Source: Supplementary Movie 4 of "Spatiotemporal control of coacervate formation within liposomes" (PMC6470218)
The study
The authors make cell-sized liposomes (about 10 µm) on a microfluidic chip, put protein pores in their membranes so that small molecules can enter from outside, and use them to study liquid-liquid phase separation of charged polymers in a confined volume. No living cells are filmed.

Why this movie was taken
It tests an enzyme-driven system. One liposome contains the enzyme PNPase, short fluorescent RNA seeds (cy5-U20, shown green) and spermine, a positively charged small molecule. UDP, the substrate PNPase uses to lengthen RNA, is supplied outside and can pass through α-hemolysin pores. Spermine is also present outside. The membrane is DOPC with a rhodamine lipid (red). Single panel, wide-field epifluorescence, false colour, two channels overlaid. The printed clock runs from 0 to 755 s, about 5 s per frame; the text does not say what event 0 s marks in this movie. Scale bar 5 µm.

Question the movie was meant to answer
Does the distribution of the labelled RNA inside the liposome change over time, and if so, when, where and how?

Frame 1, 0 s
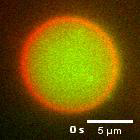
The liposome is a roughly 10 µm synthetic compartment built to make its own phase-separating polymer. Its DOPC bilayer, marked by the rhodamine lipid, holds in PNPase and the cy5-U20 seeds, while α-hemolysin pores should let UDP diffuse in. PNPase adds the uridylate of each UDP to the 3′ end of an RNA and releases phosphate, so each labelled seed can grow into long polyU. Spermine carries several positive charges and can bridge RNA phosphates. A 20-mer offers few binding sites, but a long chain offers many, so above some length polyU and spermine should condense into an RNA-rich liquid, a coacervate. The experiment asks whether this happens inside the lumen. Cy5 reports where the RNA is, not how long it is.

At 0 s nearly all the labelled RNA is dissolved. Cy5 fills the lumen up to the membrane, and its brighter middle fits the longer light path through the centre of a sphere in wide-field. One faint speck barely stands out from the dissolved signal, so condensation may already be beginning, or this may be noise. The cy5 signal outside is much weaker, so the liposome is retaining its RNA, and the membrane is round and continuous. PNPase may already be elongating the seeds, since short and moderately extended RNA would look the same here and the meaning of time zero is not stated.

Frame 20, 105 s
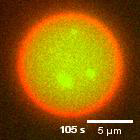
The labelled RNA is already condensing into several small coacervate droplets, probably because PNPase has lengthened some seeds enough for spermine to bridge them into an RNA-rich liquid. Two or three cy5-rich spots under about 1 µm are present within the outline by 5 and 10 s, and similar ones recur in most frames, often two or three at once. Larger bodies follow: one with a second by the membrane at 80 and 85 s, an elongated one at 100 s, and by 105 s two clear bodies of 1 to 1.5 µm with a fainter third. Cy5 still fills the lumen, so the two phases coexist, and each body holds no more than about 1 to 2% of the cy5 signal.

Micrometre droplets can diffuse across this lumen within seconds to tens of seconds, so the even lumen at 90 s probably means they were out of focus, and I cannot trace individual droplets or show fusion. Some caution about location remains: cy5-rich particles drift outside during the first 40 s, one touching the membrane at 30 s. The membrane stays round and continuous. Its outline varies between 9.5 and 10.2 µm until 40 s, is 10.5 µm after a gap in the clock at 55 s, and then stays constant, which fits refocusing better than gradual swelling.

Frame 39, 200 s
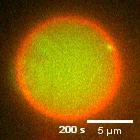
The liposome keeps several mobile RNA-rich droplets at once beside a large dissolved pool, so condensation persists through this interval. Two or three bodies share the outline at 110, 120, 125, 130, 170, 190 and 195 s, some by the membrane and some deep in the lumen. The larger ones reach about 1.8 by 1.2 µm at 165 s and 2.1 by 1.5 µm, somewhat blurred, at 195 s. Between them the lumen is almost even at 140 and 145 s or shows only broad patches at 135, 150, 180 and 185 s. By 200 s there is a small spot at the membrane. Sharp bodies returning within one or two frames of blurred patches fit droplets drifting through focus better than repeated dissolving and re-forming.

The largest bodies hold roughly 1 to 2% of the cy5 signal, much as at 105 s, so no clear growth is shown; the brightest ones saturate the display, which would hide some. PNPase may still be lengthening RNA, with only part of the pool long enough to condense. Cy5-rich particles outside are now rare and faint, which favours droplets in the lumen, although the spot touching the membrane at 200 s could lie on either side.

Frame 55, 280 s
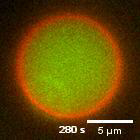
Coacervate droplets in the liposome now include a larger one, consistent with small droplets merging or gathering newly lengthened polyU. A bright body sits at the membrane at 205 and 210 s and compact bodies of about 1.7 by 1.2 µm lie inside at 215 and 220 s. After nearly even lumens at 230 and 235 s, two bodies appear at 245 s, and a compact one is seen at 250, 255 and 260 s. A textured disc 2 to 2.5 µm wide lies just inside the membrane at 265 s and is accompanied by a smaller compact body at 270 s. A sharp, intense body about 1.3 µm across follows at 275 s, and only a faint broad patch is left at 280 s.

The 265 and 270 s discs carry about 3% of the cy5 signal, against 2% or less for bodies before 200 s, so one droplet has probably gained RNA. Their spread reflects defocus, so their width overstates the droplet. A move of about 5 µm within 5 s, from the 260 s body to the 265 s disc, would be unusually long for free diffusion; since two bodies are visible at 270 s, these may be different droplets. No merger is caught. Rhodamine starts to dim at about 235 s, probably through bleaching, while the membrane remains round and continuous, so the greener lumen does not indicate RNA enrichment.

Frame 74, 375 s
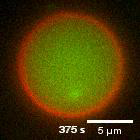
The liposome holds at least two coacervates of different size, a larger one and a small one, while most labelled RNA stays dissolved. At 295, 325 and 330 s a compact body under 1 µm across appears together with a ringed disc about 3 µm wide. The discs at 285, 330 and 360 s, with a bright centre and concentric rings, have the pattern of a compact droplet out of focus, so they are neither hollow nor 3 µm across. In the same authors' movie of an already formed polyU/spermine droplet, one persistent droplet alternates between such discs and a sharp spot.

Each of these discs carries about 3% of the cy5 signal, so the defocused droplet is the larger of the two. It is probably the sharp, intense body about 1.4 by 1.1 µm seen at 340 s and again against the membrane at 365 s, the latter only 5 s after the 360 s disc. It is dimmer and more blurred at 370 and 375 s. The even lumen at 345 s is therefore best read as a gap in detection. The disc signal is similar at 265, 285, 330 and 360 s, so the large droplet shows no clear growth here.

The membrane stays intact. Dimming of dissolved RNA parallels the dimming of rhodamine, so bleaching is likely and any depletion modest.

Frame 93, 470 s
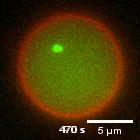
The liposome continues to carry one larger and one smaller RNA-rich coacervate, and their visibility depends mainly on whether they are in focus. A bright body about 1.3 by 1.0 µm at 380 s gives way to a ringed disc by the membrane at 385 s and blurred spots at 390 and 395 s. Nearly even lumens at 400, 405, 425, 435 and 440 s alternate with faint patches or small spots. A small body is seen at 445, 450 and 455 s, about 0.9 by 0.6 µm and holding under 1% of the cy5 signal. At 460 and 465 s a faint spot and a separate broad patch coexist, so the sharp body at 470 s, about 1.1 by 0.8 µm and well inside the outline, is probably the larger droplet returning to focus rather than the 455 s body grown.

The 470 s body looks striking partly because the dissolved background has dimmed; sharp bodies at 365 and 380 s were as bright and slightly larger, so growth is not shown. The elongation recurs along the same directions in many bodies and is more likely optical than two droplets fusing. The 470 s droplet occupies roughly 0.1% of the lumen's volume but holds at least 1.5% of its cy5 signal, an enrichment of at least about 15-fold, which is too little RNA to account for the dimmer pool. Bleaching probably dominates. The membrane remains continuous.

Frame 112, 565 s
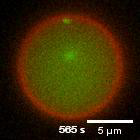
The liposome holds at least two RNA-rich coacervates that move freely, and the larger one is now in focus often. Sharp bodies about 1 µm across lie deep in the lumen at 475 s, near the membrane at 480 s, inside again at 495 s, and at 525, 540 and 555 s. Between them it appears blurred, as a ring-textured disc at 500 s and as broad haze at 490 and 515 s. At 535 s a body about 1.8 by 1.2 µm lies close to the inner side of the membrane with a smaller one deeper in the lumen. At 550 s none is distinct. At 555 s a bright body accompanies a faint spot near the membrane, and two dim bodies are seen at 565 s.

Sharp bodies well inside the outline favour the lumen: with the liposome's equator near focus, particles above or below it would be about 5 µm away and strongly blurred. The body near the membrane at 535 s is well away from it by 540 s, if it is the same one, so lasting wetting of the DOPC is not evident.

The larger body carries about 3 to 4% of the cy5 signal at 500, 535 and 555 s, at or slightly above its share at 265 to 385 s. PNPase may be supplying more condensable polyU, but steady growth is not established. Dissolved RNA remains abundant, and its dimming is probably mainly bleaching.

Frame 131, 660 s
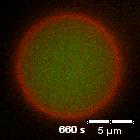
The liposome still holds two mobile RNA-rich coacervates for most of this interval, but only one is seen at a time at its end. A compact body is followed at 595, 600 and 605 s, becoming sharp near the membrane. At 615 s two are sharp together deep in the lumen, one about 1.3 by 1.0 µm and one about 0.7 µm, with roughly 3.6 and 1.1% of the cy5 signal. They are about 3.4 µm apart at 625 s and 1.5 µm apart at 630 s, one against the inner edge of the membrane. From 635 to 650 s there is only a single faint or blurred body, or none, and at 655 s one intense body about 1.1 by 0.8 µm. The lumen looks even at 660 s.

The pair could have merged soon after 630 s, as liquid droplets do, but the merger is not caught, and one member may simply be out of focus. Spots on the membrane at 580 s and at its outer edge at 595 s are small; they could be the smaller droplet touching the bilayer or particles outside.

The intense 615 and 655 s bodies show that condensation persists, and their size gives no sign of steady growth. The dissolved RNA signal keeps dimming far more than a droplet with a few percent of it could explain, which favours bleaching. The membrane remains continuous.

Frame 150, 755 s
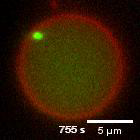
The liposome ends with its labelled RNA in two coexisting phases: a dimmer dissolved pool and, in every frame where a body is clear, one compact coacervate. This is consistent with PNPase making polyU long enough for spermine to condense, and with earlier droplets having coalesced. A single body is compact at 670 s, sharp and intense at 680 s, about 1.9 by 1.3 µm at 685 s and blurred at the membrane at 690 and 700 s. The lumen is even or hazy from 705 to 715 s. A single body then returns at 720 s, elongated at 725 s and intense at 730 s, fades to a faint disc at 740 s and is sharp again from 745 to 755 s, about 1.1 by 0.9 µm. The 725 s elongation probably reflects defocus, since larger blurred bodies lie along the same direction throughout.

From 730 to 755 s the body stays within about 1.2 µm of the membrane, shifting 0.4 to 1.8 µm between frames without flattening. It may adhere weakly, or just linger there by chance; spreading on the DOPC is not seen.

The droplet now holds about 4 to 6% of the liposome's cy5 signal, against about 3% between 265 and 500 s. That could be real enrichment, or the dissolved pool may bleach faster, since the droplet's absolute signal has changed little. The dissolved signal is about 70% lower than at 55 s, mostly through bleaching rather than depletion. The membrane remains continuous.

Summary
The liposome encloses PNPase, cy5-U20 seeds and spermine, while UDP should enter through α-hemolysin pores. PNPase adds uridylate to RNA 3′ ends, and spermine can bridge the resulting long chains into an RNA-rich coacervate. Cy5 shows where the RNA is, so elongation is inferred.

At 0 s nearly all labelled RNA is dissolved. Several spots under 1 µm are present from 5 s, and until about 200 s two or three bodies, growing to 1 to 2 µm, often share the outline. From about 265 s to 630 s a larger droplet and a smaller one are seen, sometimes together, as at 270, 330, 535 and 615 s. After 630 s no frame shows two, and a single compact body recurs to 755 s, when it is about 1.1 by 0.9 µm beside the membrane. Sharp bodies alternate with ringed discs and even lumens as droplets drift through focus. A dissolved pool persists but dims, mostly through bleaching. The membrane remains continuous.

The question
Answered for distribution, only partly for cause. The labelled RNA becomes unevenly distributed almost from the start, with several small droplets by 5 to 105 s, then fewer and larger ones, and a single visible droplet after 630 s. This is coarsening, although no fusion event is caught and a second droplet out of focus cannot be fully excluded. The droplets move throughout the lumen and visit the membrane.

Bodies in focus well inside the outline (255, 475, 540, 615 s) and the rarity of cy5 particles outside after 40 s favour an internal location; a few membrane spots (200, 580, 595 s) could be external. The largest body holds 2% or less of the cy5 signal before 200 s, about 3% at 265 to 500 s and 4 to 6% at 680 to 755 s. Display saturation, focus and unequal bleaching limit that comparison. PNPase-driven coacervation is the likely mechanism, but the movie has no UDP-free or enzyme-free control and RNA length is unseen.

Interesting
1. Most labelled RNA signal stays dissolved beside the droplet. PNPase is highly processive in degrading RNA (PMC5872136); if it extends seeds the same way, it may lengthen a few and leave many short, or the long chains may have a substantial saturation concentration. Coexistence is well supported; its cause is a guess. RNA lengths on a gel and bleaching-corrected confocal stacks would help separate these.

2. Many small droplets give way to one. In other lipid vesicles, polylysine/ATP coacervates begin as several small droplets that fuse into one over tens of minutes (PMC7187140), and the same sequence occurs in the authors' polylysine/ATP movie. Fusion is probable here too, perhaps just after the pair comes within about 1.5 µm at 630 s; ripening by RNA exchange is an alternative. Confidence is moderate. Fast three-dimensional tracking would test it.

3. The droplet visits the membrane repeatedly, and stays beside it from 730 to 755 s, without spreading. Spermine/polyU droplets do not wet uncharged POPC/cholesterol membranes but do wet cationic ones (PMC9354246), so weak attraction to DOPC is expected. Whether the final stay is adhesion or chance is open; longer tracking with DOPC compared against charged lipids would test it.

